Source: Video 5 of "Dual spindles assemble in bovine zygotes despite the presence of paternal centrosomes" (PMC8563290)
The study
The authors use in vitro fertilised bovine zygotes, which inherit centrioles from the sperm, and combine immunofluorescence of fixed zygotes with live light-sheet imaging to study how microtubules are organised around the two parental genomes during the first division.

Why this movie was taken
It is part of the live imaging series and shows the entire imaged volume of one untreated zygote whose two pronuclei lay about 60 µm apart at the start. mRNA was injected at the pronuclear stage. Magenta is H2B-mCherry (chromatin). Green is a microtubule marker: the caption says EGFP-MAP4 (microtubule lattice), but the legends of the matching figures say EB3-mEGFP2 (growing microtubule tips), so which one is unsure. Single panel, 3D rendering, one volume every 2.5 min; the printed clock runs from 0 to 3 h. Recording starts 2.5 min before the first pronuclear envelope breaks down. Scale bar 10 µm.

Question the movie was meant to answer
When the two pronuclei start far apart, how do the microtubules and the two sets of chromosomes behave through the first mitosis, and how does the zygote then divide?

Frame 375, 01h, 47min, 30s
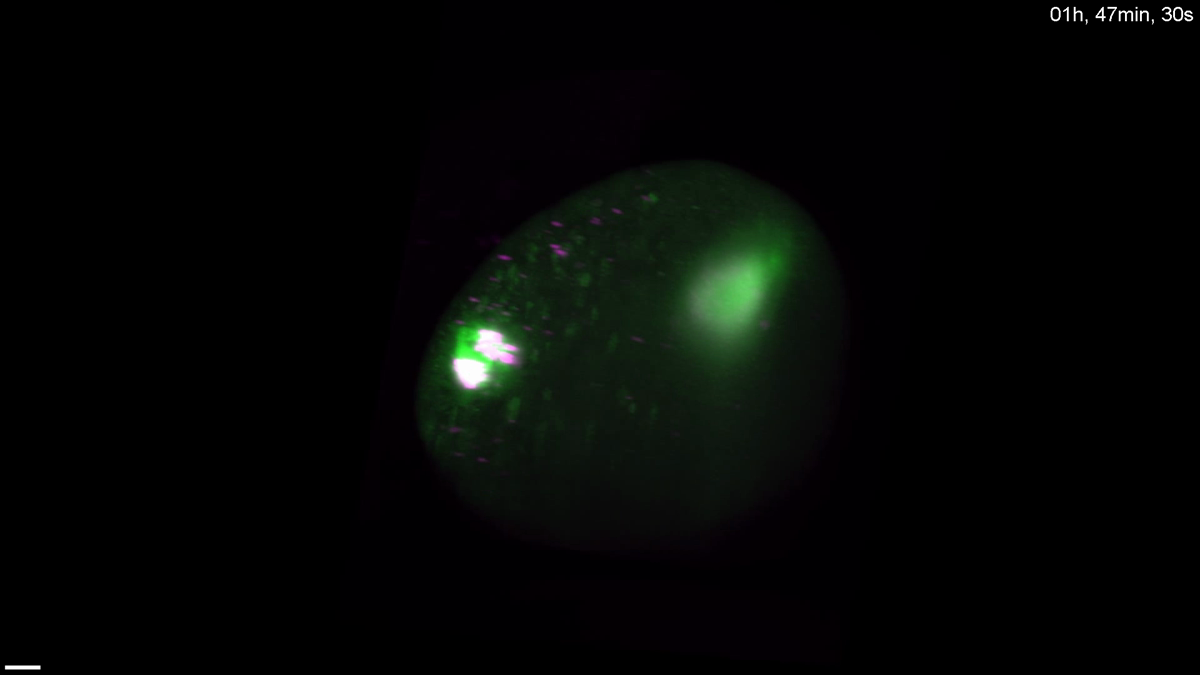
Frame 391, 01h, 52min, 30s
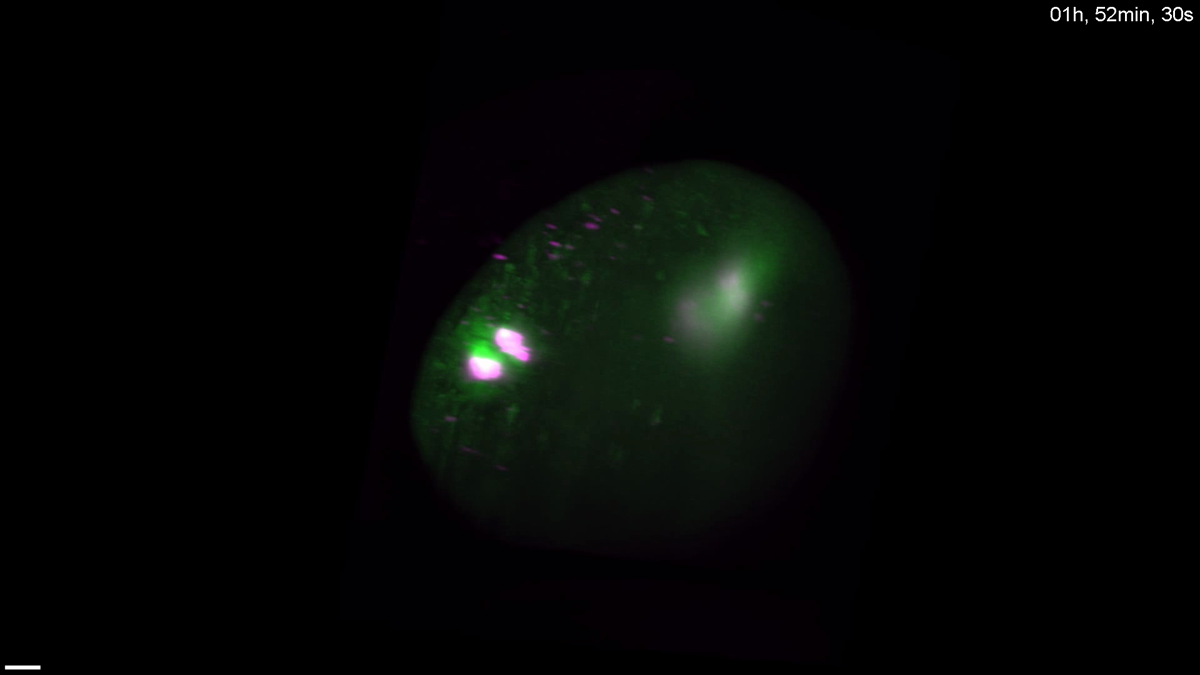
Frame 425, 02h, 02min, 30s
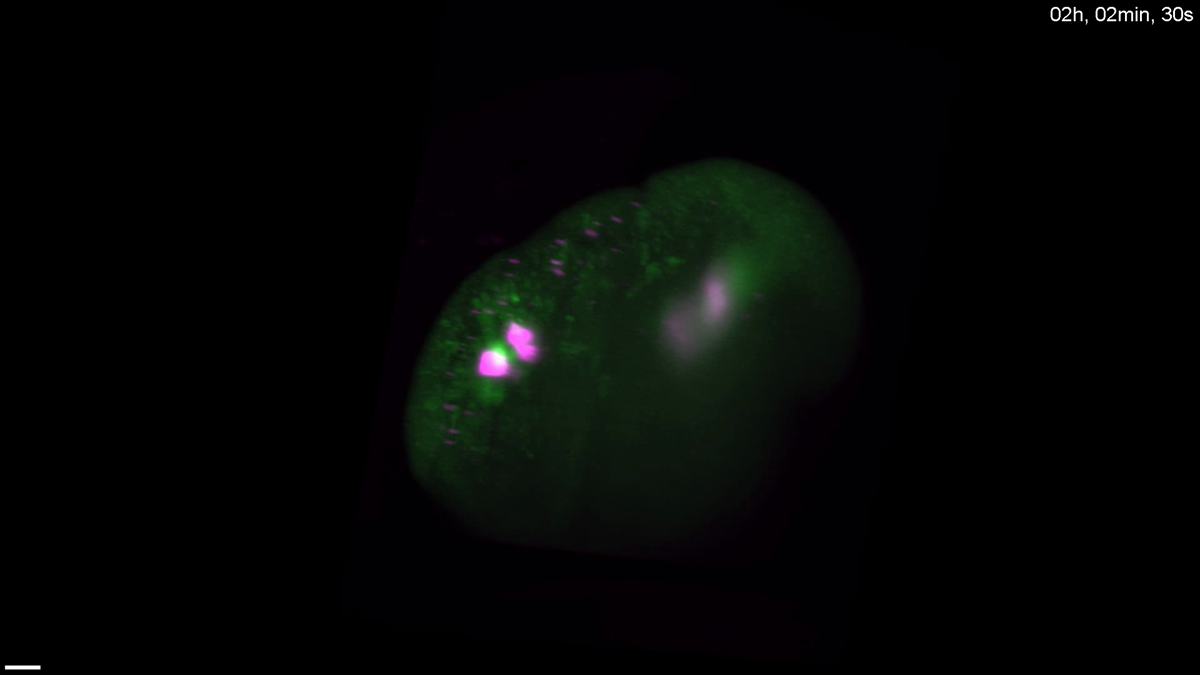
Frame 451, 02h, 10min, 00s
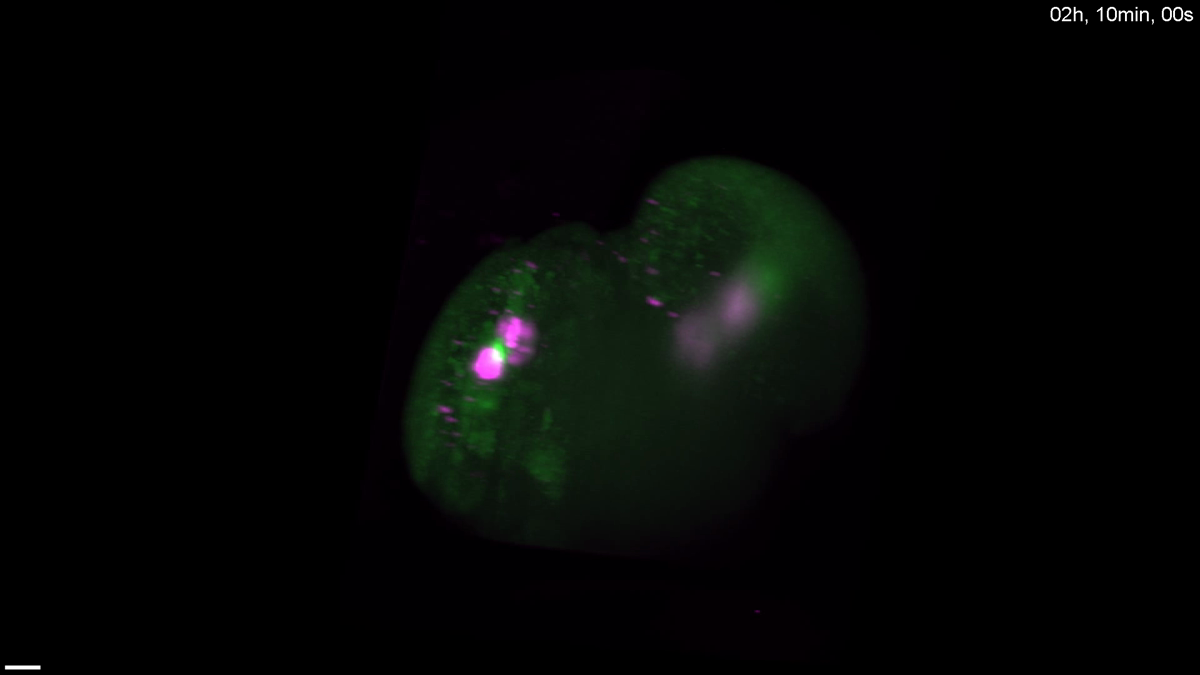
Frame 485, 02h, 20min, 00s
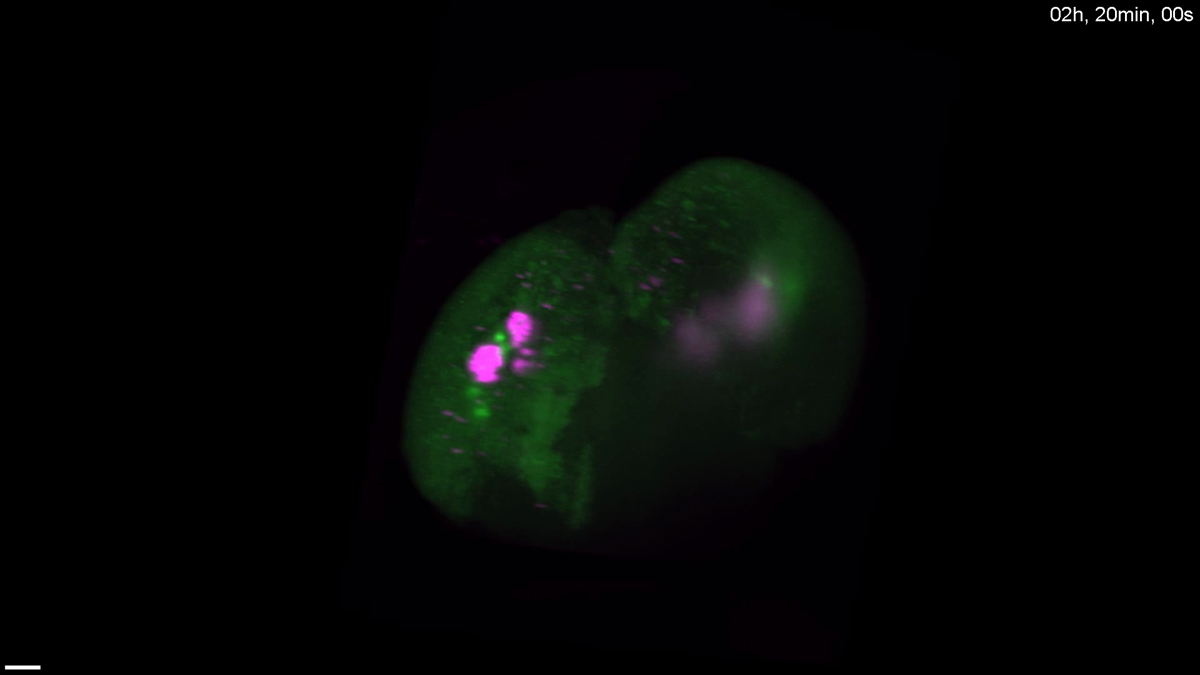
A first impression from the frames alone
Only the inner sister sets, away from the visible foci, break into several nuclear bodies. Seen: in both spindles the sister beside the bright focus stays mostly one mass, while the inner one is ragged or diffuse in anaphase and ends as several H2B bodies. One small cortex-side body lies beside the midzone remnant. The pattern is mirrored in one cytoplasm, which gives an internal control. Inference: a pole without a strong centrosome may move chromosomes but gather them poorly, so each spindle would make one sound nucleus and one fragmented one. Centrosome absence at the inner pole is unproven, and blur weakens the distant case.

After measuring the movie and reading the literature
Chromosomes splay at the spindle end lacking centrosome
In one cow zygote with two separate spindles, the one spindle that could be fully judged gave a whole nucleus at the end with a visible centrosome and several small nuclei at the end without one; the blurred second spindle could not be fully judged.

What cannot be tested here comes first: centriole absence at the inner poles, whether that absence causes anything, and whether each body has its own envelope. The evidence is one zygote with two spindles, each reported by the authors to hold one centrosome.

For the near spindle the first reader is right. The sister beside the green focus becomes one rounded nucleus (solidity 0.96-0.97, frames 561-621). The other loosens from about 2 h 05 min and ends as four or five H2B bodies by eye, one beside the midzone remnant. The number depends on threshold: at 621 the bodies touch and count as one ragged object (solidity 0.65) at the lower cut.

Video 4 shows the same spindle more sharply. From early anaphase the focus-side set tightens (solidity 0.91 to 0.98) and the far set opens into a V (0.85 to 0.78). Splaying therefore precedes visible furrows. Against a strong effect, the sisters' widths across the axis are nearly equal by the last frames, and the far set is still one connected object when this movie ends. The metaphase spindle looks bell-shaped, but widths differ clearly only 50 px from the plate (72 v 96 px), little at 40 px, and reverse at 60 px.

In the distant spindle the inner set also becomes at least three bodies, but the outer set is deep, blurred and possibly lobed, so the word 'only' is untested there. Full asymmetry is thus shown in 1 of 2 spindles.

In two other zygotes with joined spindles, 4 of 4 sister sets form one main body. These spindles differ in more than centrosomes, so the control is weak.

The preferred reading, a poorly focused pole delivering dispersed chromosomes, is inferred. Both inner poles also face the cell centre and the other spindle, so position explains the layout equally well, and a tripolar inner half is possible.

The source paper reports monocentrosomal spindles, multiple furrows and failed cytokinesis. Passages read mention no one-sided splaying or multiple nuclei, although Fig. 3C includes a frame with unequal sister shapes. Figs. 1, 2, 4, S3 and S5 were not opened. In human zygotes, pole defocusing already goes with multinucleation and, when one-sided, lay at the pole without the sperm tail in 4 of 6; but those poles were gamma-tubulin positive, which speaks against simple centrosome loss. What remains new is a sister comparison inside one bovine monocentrosomal spindle. The decisive count is nuclei per pole in fixed distant-spindle telophases stained for Nedd1 or Cep192.

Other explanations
(1) Position: both inner poles face the cell centre and the other spindle, both outer poles the cortex. Perfectly confounded with centrosome presence in 2 of 2 spindles; about 0.25. Against: does not obviously predict the blunt metaphase pole. (2) Chance pole defocusing or a hidden third pole: the V of two plates could be a tripolar anaphase; no distinct third focus in green; about 0.15. (3) Late disruption by abnormal furrows or phototoxicity: fragments separate as furrows form (about 2 h 05-2 h 10), but splaying comes earlier; about 0.05. (4) Depth or rendering artefact: unlikely for PN1 (about 0.05) because V4 shows it from another view; remains live for PN2.

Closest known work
Nearest: PMC11199590 (Ono 2024, human zygotes; opened). Same: first-mitosis pole defocusing goes with multinucleation (defocused in 11/20 multinuclear v 0/6 mononuclear); 6 of 11 one-sided, and 4 of those 6 at the pole without the sperm tail. Different: human, joint spindle, defocused poles were gamma-tubulin positive but offset, which counts against simple centrosome absence; no sister-by-sister nuclear count in the passages read. PMC9528162 (bovine multipolar divisions; opened in passages): private parental spindles yielding a mononucleated and a multinucleated cell, micronuclei from misaligned or lagging chromosomes; not tied to pole or centrosome. PMC8563290 (source, opened). PMC9643329 (not opened, opening seen). Left as new: a within-spindle sister comparison in one bovine monocentrosomal spindle.

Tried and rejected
Otsu plus k-means split failed in V1/V2 because debris was captured; per-body thresholds replaced it. LoG peaks overcount (up to 6 in the plainly single outer PN1 nucleus) and were not used. First PN1 crop missed the target, redone in a check. No inner/outer ratio is claimed for PN2 because components merge or split with depth. Simple lagging chromosomes as main cause: no set was seen left between the plates of V4. Controls: V1 shows a small 263-px magenta object between the sisters at frame 631, either debris or a stray chromosome.

